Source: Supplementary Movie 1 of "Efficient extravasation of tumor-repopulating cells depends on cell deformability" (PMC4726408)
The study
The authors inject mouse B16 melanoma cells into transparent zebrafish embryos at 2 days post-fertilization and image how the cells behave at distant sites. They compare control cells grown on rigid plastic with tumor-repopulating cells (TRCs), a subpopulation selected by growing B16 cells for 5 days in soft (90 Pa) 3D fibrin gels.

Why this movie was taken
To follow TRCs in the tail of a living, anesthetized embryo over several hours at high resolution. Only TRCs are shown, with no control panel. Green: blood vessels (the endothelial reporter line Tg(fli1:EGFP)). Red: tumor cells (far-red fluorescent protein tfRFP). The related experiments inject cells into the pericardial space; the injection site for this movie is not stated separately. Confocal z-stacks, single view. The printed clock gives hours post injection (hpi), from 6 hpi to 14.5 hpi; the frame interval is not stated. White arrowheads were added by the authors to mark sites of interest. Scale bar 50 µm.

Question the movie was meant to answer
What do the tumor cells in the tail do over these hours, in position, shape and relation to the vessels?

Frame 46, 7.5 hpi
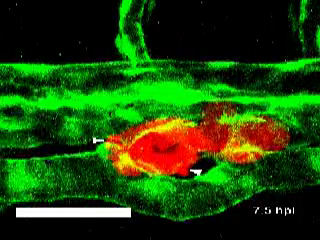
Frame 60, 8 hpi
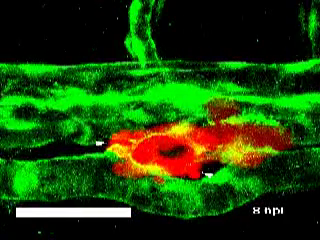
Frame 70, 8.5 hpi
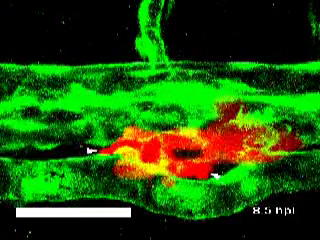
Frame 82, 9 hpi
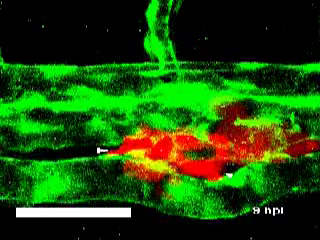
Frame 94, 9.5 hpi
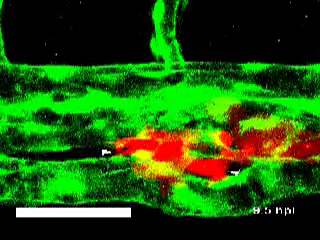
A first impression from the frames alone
One dorsal TRC may travel about 40 µm headward while its neighbours stay lodged. Seen: judged against the intersegmental vessel base, the dim dorsal tfRFP profile lies about 35 µm tailward at 7.5 hpi, roughly 25-30 µm at 9 hpi, about 10-13 µm at 10.5-12 hpi, and slightly headward from 13 hpi. It then only follows drift. The notes logged two separate shifts (10.5 and 13 hpi), but the track across time points suggests one long, stepwise journey. Inference: if it is one cell, this is by far the farthest-moving TRC, at roughly 7 µm/h, and 'TRCs stay at one site' holds only for the core. Headward is downstream for venous flow and upstream for arterial flow, so it could be venous transport with catching, crawling on endothelium, or movement outside the vessel. Weak point: identity is uncertain at 9-10.5 hpi, when the profile becomes EGFP-overlapped and jumps.

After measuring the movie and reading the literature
One melanoma cell shifts headward past lodged neighbours
In the tail of one zebrafish embryo, one round melanoma cell profile moves about 30 µm (38 µm if its last step is the same cell) toward the head over five hours while the bright main clump beside it stays near its starting place.

This is one cell profile in one embryo, with no second movie to repeat it. Most tumor cells here form a lodged clump in the plexus of the tail. The first reader thought that one dim cell on the dorsal side leaves its place and travels headward. The pixels bear this out, with a weaker last step.

The movie has 18 time points half an hour apart. The tissue drifts tailward on screen by about 107 px, and three vessel regions agree. With that removed, a compact red profile buds from the tailward cluster at 7-7.5 hpi and moves headward, 30 µm by 12.5 h and 38.5 µm by 13 h, when it is level with the intersegmental vessel base. An independent strip kymograph shows one peak at 15 of 15 time points from 7.5 h. The cell moves in bursts of up to 10 µm per half hour, with a pause from 10.5 to 12 h. Meanwhile the body of the core stays near its place.

Three measurements limit the claim. Tissue close to the cell shifts by up to 7 µm, which halves the apparent movement before 10 h and leaves 21 µm from 8 to 12.5 h against the nearest landmark. At 13 h the red signal doubles and a faint smear remains behind, so the final 9 µm may be a second cell or a change of depth. And neighbours are not all still: a process of the core advances 18 µm and retracts, and the tailward cluster spreads. In contrast, at the largest step, 10 to 10.5 h, the old site empties as the new one fills, while the nearest landmark barely moves.

How the cell moves is untested. Headward is downstream for venous blood, and a round cell could be repeatedly loosened and caught. Slow adherent movement in plexus channels fits the small bursts slightly better. A rendered projection cannot say whether the cell is inside the vessel, and there is no flow tracer or macrophage label.

The paper does not report the journey. Supplementary Fig. 11 shows the bud to 9 hpi without comment; Figs 6-8 and Supplementary Fig. 12 are stills. The text says cells move around the tail in aggregates and not singly, so this is one modest exception. Individual intravascular tumor-cell movement in zebrafish is already known (PMC7411039; PMC4277486 citing Stoletov 2010). This is a measured single instance of a known kind.

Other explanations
1. Passive catch-and-release of a lodged cell by venous flow (about 25%). For: headward is the venous direction (head left by Fig. 6b; venous direction is established knowledge), stepwise movement, round shape without visible protrusions. Against: only two steps of about 9-10 µm with a 1.5 h pause; a freed cell would be expected to leave the field. Not tested without a flow record.

2. Relay of two cells, most likely at 12.5 to 13 h (about 30% for that step). For: dorsal red doubles and a smear stays behind. Against: no second peak in any of 15 time points; the profile already moved left at 12.5 h; approach toward the objective could also brighten it. About 30 µm of travel would still stand.

3. Drift, uneven stretch or plexus remodelling. Drift alone is rejected: on screen the tissue moves tailward, and the core does not share the shift. Local strain is a real contributor: at most 7 µm, and up to half of the movement before 10 h; it cannot supply the 10-10.5 h step, during which the EGFP bar moves 1 px.

4. Movement outside the endothelium (about 15%). EGFP over the profile rises from 67 at 7.5 h to 130-186 at most later times (100 at 11 h), meaning changed depth or covering. The rendered projection cannot separate the two.

5. Carriage by a host phagocyte, or a pushed or dying cell (about 15%). For: round shape; at the start the neighbouring cluster is spreading and could push it. Against: red gets brighter. No macrophage or death marker.

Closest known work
Nearest opened: PMC7411039. Light-sheet tracking of human breast cancer and leukemia cells in zebrafish; breast cancer cells adhere in the caudal hematopoietic tissue, with a mean net displacement of 71 µm, and a few reach the tail without blood flow, read by the authors as active migration. Same: intravascular movement of individual tumor cells. Left as new: one mouse B16 repopulating cell leaving a lodged clump for about 30 µm in steps, in data described as aggregate movement.

PMC4277486 (opened by keyword): HeLa cells, invasion and endothelial-covering extravasation; it cites Stoletov et al. 2010 for Twist promoting intravascular migration in zebrafish. I tried to open Stoletov 2010 under an id recalled from memory; it was not in the open collection, so its details are unchecked.

PMC8495265 and PMC10561694, both opened by keyword: extravasation of clusters, and microclots with macrophages; no matching track in the passages returned. PMC8222393: title and abstract only, flow-dependent endothelial remodelling.

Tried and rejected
Drift as the whole cause: rejected. My first ventral control included the fixed printed scale bar and gave too little drift; I discarded and repeated it above the bar. Colour views mislead at 9-10.5 h, where the dark-red area is largely an EGFP void that lags behind the cell; the red channel shows one round profile. Repeated frames within a segment carry no new information, so medians were used. The circle fit is less certain where the lower half merges with the core (fitted diameters 15-27 µm), so diameter is not interpreted. Conservation of red as an identity test failed at 13 h. Tracking before 7 h was not trusted: the profile is not separate and the ISV match is weakest at 6.5 to 7 h (0.67). Searches in checks returned no exact precedent.

